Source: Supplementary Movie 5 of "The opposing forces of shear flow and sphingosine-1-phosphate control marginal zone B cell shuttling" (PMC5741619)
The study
The authors purify marginal zone B cells from mouse spleen and film them in coated flow chambers, to test how fluid shear flow, integrin ligands and the lipid sphingosine-1-phosphate (S1P) affect their behaviour. They compare wild-type cells with cells lacking Arhgef6, the S1P receptor S1pr3, or both.

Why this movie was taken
It shows wild-type cells treated with S1P, one of eight movies covering four genotypes with and without S1P. It appears to belong to the experiment with flow at 3 dyn per square cm, a coating of the integrin ligand ICAM-1 (2.5 µg/ml) and 200 nM S1P; these values are not given for the movie itself. Single panel, transmitted-light-type images from a wide-field microscope (10x objective), no fluorescent marker described. Cells were tracked by software; the coloured dots and lines are presumably the tracked cells and their paths, with colours only separating tracks (not stated). Flow direction, frame interval and scale are not marked; assays of this kind in the paper ran about 30 min.

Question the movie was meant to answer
How do wild-type cells behave under shear flow when S1P is present, and do their paths show any preferred direction?

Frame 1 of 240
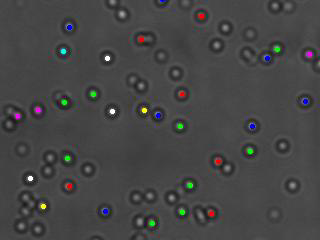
Marginal zone B cells live at the edge of the splenic white pulp, where blood percolates past them, so they must hold on against drag while shuttling to and from the follicles. Their integrin LFA-1 binds ICAM-1, and actin remodelling can turn that grip into crawling. Arhgef6, an exchange factor for Rac and Cdc42, links adhesion to this remodelling. S1P, abundant in blood, acts through receptors including S1pr3, and in vivo S1P signalling helps keep these cells in the marginal zone. In other work, T cells on ICAM-1 can crawl against flow, so flow itself can serve as a directional cue. Here wild-type cells, with both Arhgef6 and S1pr3 intact, meet flow and S1P together, and the question is whether they stay put, crawl or are pushed along.

At the start the cells are scattered over the surface, singly or in pairs and small clusters. Most look compact and round, without an obvious leading edge or tail, although this magnification would hide thin protrusions. A few fainter cells probably lie at a different focal height and may be less firmly settled. The tracked cells, only a subset, have no paths yet, so neither adhesion strength nor direction can be judged.

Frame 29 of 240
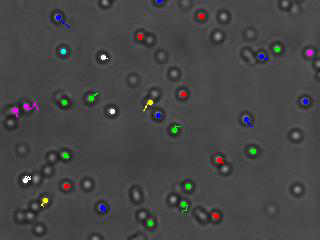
The B cells are holding on against the drag, and some have begun to crawl. None of the tracked cells is swept away, and the most mobile of them have shifted by roughly one cell diameter in small steps, while one untracked cell at the lower left has climbed about two. Paths that turn, such as that of the cell at the left which zigzags toward a neighbouring cluster, fit active crawling better than passive rolling or sliding, which should carry cells the same way. Probably LFA-1 bonds to ICAM-1 form and release as Rac- and Cdc42-driven actin pushes the cell forward, though neither is visible here.

The response is uneven: most of the tracked cells have moved less than half a diameter, perhaps from stronger adhesion or lack of polarity. Several of the longer paths lead leftward, but other cells, including untracked ones, move rightward. Among all the cells that moved, about twice as many gained ground toward the top of the field as toward the bottom. In the paper's untreated wild-type movie, described as migration up the flow, cells also gain ground toward the top, so this side is probably upstream if the chamber was mounted the same way. Some untracked cells also change partners, so at least some of the initial pairs are chance contacts rather than stable aggregates.

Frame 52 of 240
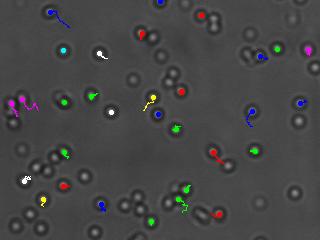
The wild-type cells are still gripping and crawling, and a shared tendency is emerging. Eight of the eleven tracked cells that clearly moved gained ground toward the top of the field and only one toward the bottom. Most of these movers also drifted left, so the leftward lean noted earlier persists alongside the climb. Neighbours that stay fixed rule out drift of the whole field. The top is probably upstream, judging from untreated wild-type cells, which also climb that way. This would fit crawling against the flow, as T cells do on ICAM-1 in other work [PMC6527389]. Progress by slow, gradual steps at different speeds still favours crawling, probably through LFA-1 turnover on ICAM-1, over passive transport.

Contacts remain brief. One tracked cell right of centre pulls up and left from its partner as the partner shifts to the other side. An elongated body lower down resolves into two separating cells; two cells stood apart there at the start and then came together, so this is not a division. Another untracked cell leaves one neighbour to join another. Most of the fainter cells have barely moved, which weakens the earlier suggestion that they are less firmly attached.

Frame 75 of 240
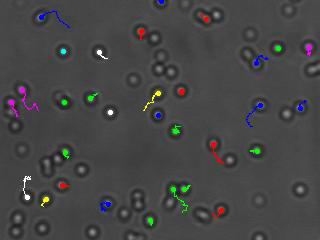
The wild-type cells stay attached and keep crawling, but their headings diverge, so the shared tendency toward the top of the field suggested earlier now looks weaker. Several cells still gain ground that way, including the one near the centre that left its partner. The farthest-travelled cell, near the upper left corner, bends leftward and slightly down, and two cells on the right turn back toward the bottom.

Individual cells also change pace. One at the lower left, previously confined to small wiggles, makes a straight run downward and then slows. A cell in the lower cluster advances until it lies beside another tracked cell, then stalls. Such starts, stops and turns under presumably steady flow favour active crawling over passive drag. Probably the cells repolarise their Rac/Cdc42-driven actin while LFA-1 holds ICAM-1, and contact may slow some of them. Several neighbours remain fixed, so S1P has not made every cell motile. Whether any cell is reading flow direction remains unresolved.

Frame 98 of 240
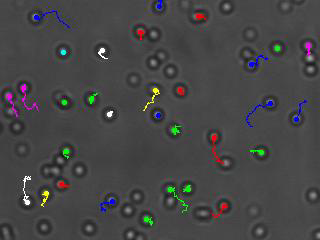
The wild-type B cells remain mobile while attached, but their headings spread further and two lose their grip. One untracked cell in the lower centre jerks toward the bottom of the field by most of a cell diameter in a single frame and is gone in the next. Another, between the right-edge runner and the tracked cell to its left, drifts down and then vanishes within one frame while its neighbours' outlines stay the same. Both have most likely detached and washed away. The slips toward the bottom suggest that drag acts that way, so the top is upstream.

The cell near the right edge turns its earlier downward drift into a run of about one cell diameter, while the tracked cell to its left keeps going rightward. Upward climbing persists in only a few, such as the single cell right of centre. Other tracked cells creep left, and the once farthest-travelled cell at upper left has nearly slowed to a halt.

Contacts keep remodelling: in the group at the top one cell departs up and right while two stay overlapped, and an untracked pair at lower left pivots without parting, as expected if each cell generates its own traction.

If S1P is uniform in the medium, it offers no gradient to follow, but it might blunt orientation to flow.

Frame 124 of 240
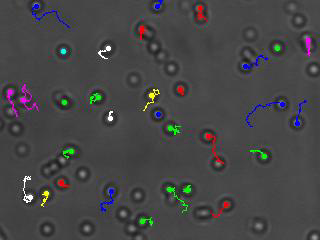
The wild-type cells mostly keep their grip but repeatedly change heading, so front-rear polarity seems short-lived. The inner of the two tracked cells at the left edge doubles back down about one cell diameter, and the central cell that once left its partner curls round and partly retraces its path. The single climber right of centre now edges left, while a lower-left cell abandons its downward run and hooks upward. The upper-left cell resumes moving, upward, so its near halt was only a pause.

Reversals under presumably steady flow are hard to explain by drag. Probably the Rac/Cdc42-driven front collapses and reforms elsewhere while enough LFA-1 bonds hold. One cell right of centre persists rightward, but others head up, down or left, further weakening a common direction. Adhesion still fails occasionally: an isolated untracked cell at the lower right slips slightly downward and disappears within one frame, with no neighbour to hide it, so it has most likely detached.

In the lower-left cluster, an untracked cell swings down to touch a tracked neighbour, then returns. A fainter cell near the bottom creeps onto another, so faint cells are not all stationary. The overlapped pair at the top resolves into two cells as one climbs off the other.

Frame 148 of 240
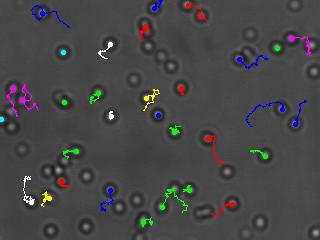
The wild-type B cells repeatedly separate from their neighbours while staying attached, but they share no common heading: about as many move toward the bottom of the field as toward the top. Near the right edge, the tracked cell abandons its upward path and runs left by about one and a half cell diameters, leaving another cell behind. A lower central cell parts from its partner and moves down and left, though their earlier overlap leaves some doubt about which one the track follows. Part of the top pair goes left, while the upper-left cell loops back down and right.

Closely spaced cells taking different directions argues again against drag alone setting the paths. Probably each cell forms its own Rac/Cdc42-driven front, and LFA-1 bonds to ICAM-1 turn over fast enough to permit movement yet hold against flow. The long-arc cell on the right has nearly stalled, while the lower right cell still edges rightward.

The grip is not absolute. One untracked cell at upper right slides steadily downward by about half a diameter over a few frames and is gone in the next, most likely because its last bonds failed and drag carried it off.

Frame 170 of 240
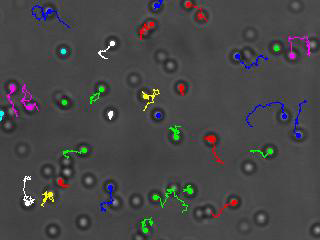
The wild-type B cells go on crawling and repolarising while attached, and headings still differ between neighbours. Near the right edge, the cell that had run left turns sharply downward and covers about one and a half cell diameters. The two cells below it also move down, so the long-arc cell had slowed rather than stopped. An untracked cell between them and the lower edge instead advances steadily rightward by about two diameters. Several others edge right, while one in the lower central cluster reverses up and left.

One cell at the left edge returns close to its starting point, so its long path has gained little ground. Such retracing suggests short-lived Rac/Cdc42-driven fronts, with LFA-1 bonds probably renewed wherever the new front forms. The rightward and downward moves are local and brief, too little to indicate guidance by flow.

At lower right, an elongated body resolves into two touching cells, more likely overlapping cells parting than a division. Two untracked cells disappear within a single frame: one below the upper central pair, whose outline does not change, and one at the right edge. Both have most likely detached, so flow keeps removing the occasional cell.

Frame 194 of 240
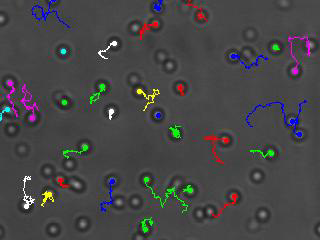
The wild-type B cells stay attached and keep crawling, and some now hold a heading longer than others, so front-rear polarity is not equally short-lived in all of them. The lower central cell that had reversed continues up and left by nearly two cell diameters, and the right-edge runner goes on downward by about one and a half. The former climber right of centre instead runs rightward by more than a diameter, undoing its leftward drift. Such varied persistence probably reflects how long each Rac/Cdc42-driven front survives, and the opposing headings still show no shared response to flow.

Contacts form as well as break. The long-arc cell moves down, then turns right and touches its neighbour around frame 188, with a small gap already reopening by frame 194, while the upper central pair splits left and right. At lower left, two untracked cells approach from different sides and merge into one elongated outline. This supports the earlier reading that elongated bodies resolving into two were touching or overlapping cells rather than divisions.

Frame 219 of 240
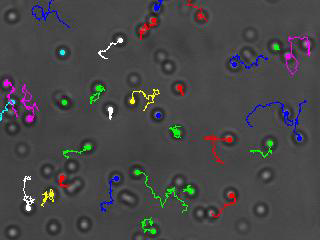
The wild-type B cells stay attached while continuing to repolarise, so S1P with flow has not settled them on one heading. The right-edge runner ends its descent and swings left, then up by more than a diameter toward another tracked cell. The long-arc cell backs away up and left from the neighbour it had just met, so that contact did not hold it. The tracked cell to the lower right turns from rightward to upward, and the central cell that once curled back now hooks left and down.

Persistence still varies: the lower central cell keeps going up and left, while untracked cells near the left edge and right of centre move rightward. These opposing runs again fit independent Rac/Cdc42-driven fronts over renewing LFA-1 bonds better than drag.

Contacts re-form too. The top cells come back together, two lower central cells close into one elongated outline, and the merged lower-left pair pivots without parting, probably on shared or overlapping adhesions. The upper-left tracked cell is no longer in view, having most likely crossed the top edge.

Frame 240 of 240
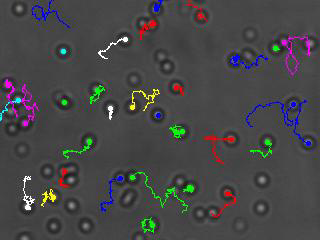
The wild-type B cells end the movie still attached, crawling and exchanging neighbours, with no shared heading. The lower-left pair seen merging and pivoting now parts: one cell moves up against the tracked cell beside it, while the other travels down by more than a diameter. Because these two were seen to merge first, their parting is separation rather than division. The lower central pair instead swings through roughly a right angle without parting, probably because the two cells pull from different sides.

Near the right edge, the runner climbs up and left to its tracked neighbour. The long-arc cell goes up and right while the cell it left moves down and right. The persistent lower central cell reverses downward and meets a tracked cell approaching from its left.

These moves again suggest independent Rac/Cdc42-driven fronts over renewing LFA-1 bonds. Cells thus combine grip with crawling that now has no net direction. In the paper's untreated wild-type movie, cells at this stage are still gaining ground upstream, so S1P probably weakens guidance by flow rather than crawling itself.

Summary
Marginal zone B cells must resist blood drag yet still move. Integrin LFA-1 gripping ICAM-1 supplies adhesion, and Arhgef6-linked Rac/Cdc42 signalling probably drives actin protrusion, though this movie shows only cell positions. The frame interval is unmarked, so times are frame numbers; if the movie spans about 30 min, one frame is roughly 7–8 s.

The cells start round and scattered (frame 1). By frame 75 about a third of the tracked cells lie one to nearly three diameters from their start, while another third have moved less than half a diameter. Around frame 124 several double back, suggesting short-lived front-rear polarity; by frame 194 a few hold longer runs. Contacts form and break throughout, and the cells remain mobile at frame 240. No tracked cell is visibly swept downstream; the upper-left one crosses the top edge around frame 195. At least six untracked cells vanish within one frame (between frames 76 and 169), several after slipping toward the bottom of the field, so they have most likely detached. Gradual, turning movements of the rest favour crawling over passive drag.

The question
Wild-type cells in S1P stay mostly attached and crawl at uneven speeds, with frequent turns and only a weak preferred direction. Flow is unmarked, but the top of the field is very probably upstream: untreated wild-type cells, described as migrating up the flow, gain ground toward it, and cells about to be lost slip the other way. Here 14 tracked cells finish more than half a diameter toward the top and 4 toward the bottom, while left and right roughly balance. Averaged over all cells, the net climb is a little under half a diameter, against about one diameter in the untreated movie. The climb is made mostly in the first third; after about frame 80 it is near zero, whereas untreated cells climb most in their last third. Path lengths are similar in the two movies, so S1P appears to weaken guidance by flow rather than crawling itself.

The other genotypes viewed fit a role for S1pr3: cells lacking it climb about as well with S1P as without, whereas cells lacking Arhgef6 lose their net climb. Each comparison rests on one movie per condition, so its size is uncertain.

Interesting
First, immobile and motile cells coexist. An upper-left cell and one near the centre barely move across frames 1–240. I am confident of the difference, not its cause: integrin activation, polarity or viability could vary. Live actin and active-LFA-1 imaging with a viability dye would test this.

Second, some movers cover ground while others retrace. The lower central tracked cell tangles around its start, whereas a nearby cell travels several diameters (frames 194, 240). Polarity lifetime may differ between cells; moderately sure, given possible track swaps. Rac/Cdc42 biosensors and persistence measurements, with Arhgef6-deficient cells, could test it.

Third, contacts have different fates. One left-hand pair persists throughout, while the long-arc cell meets a neighbour (around frame 188) and then backs away. This could reflect cell-cell adhesion in some pairs and contact-triggered repolarisation in others; low confidence, since chance could explain it. Comparing turning after contact with simulated encounters, at varied densities and with adhesion blocked, would help.

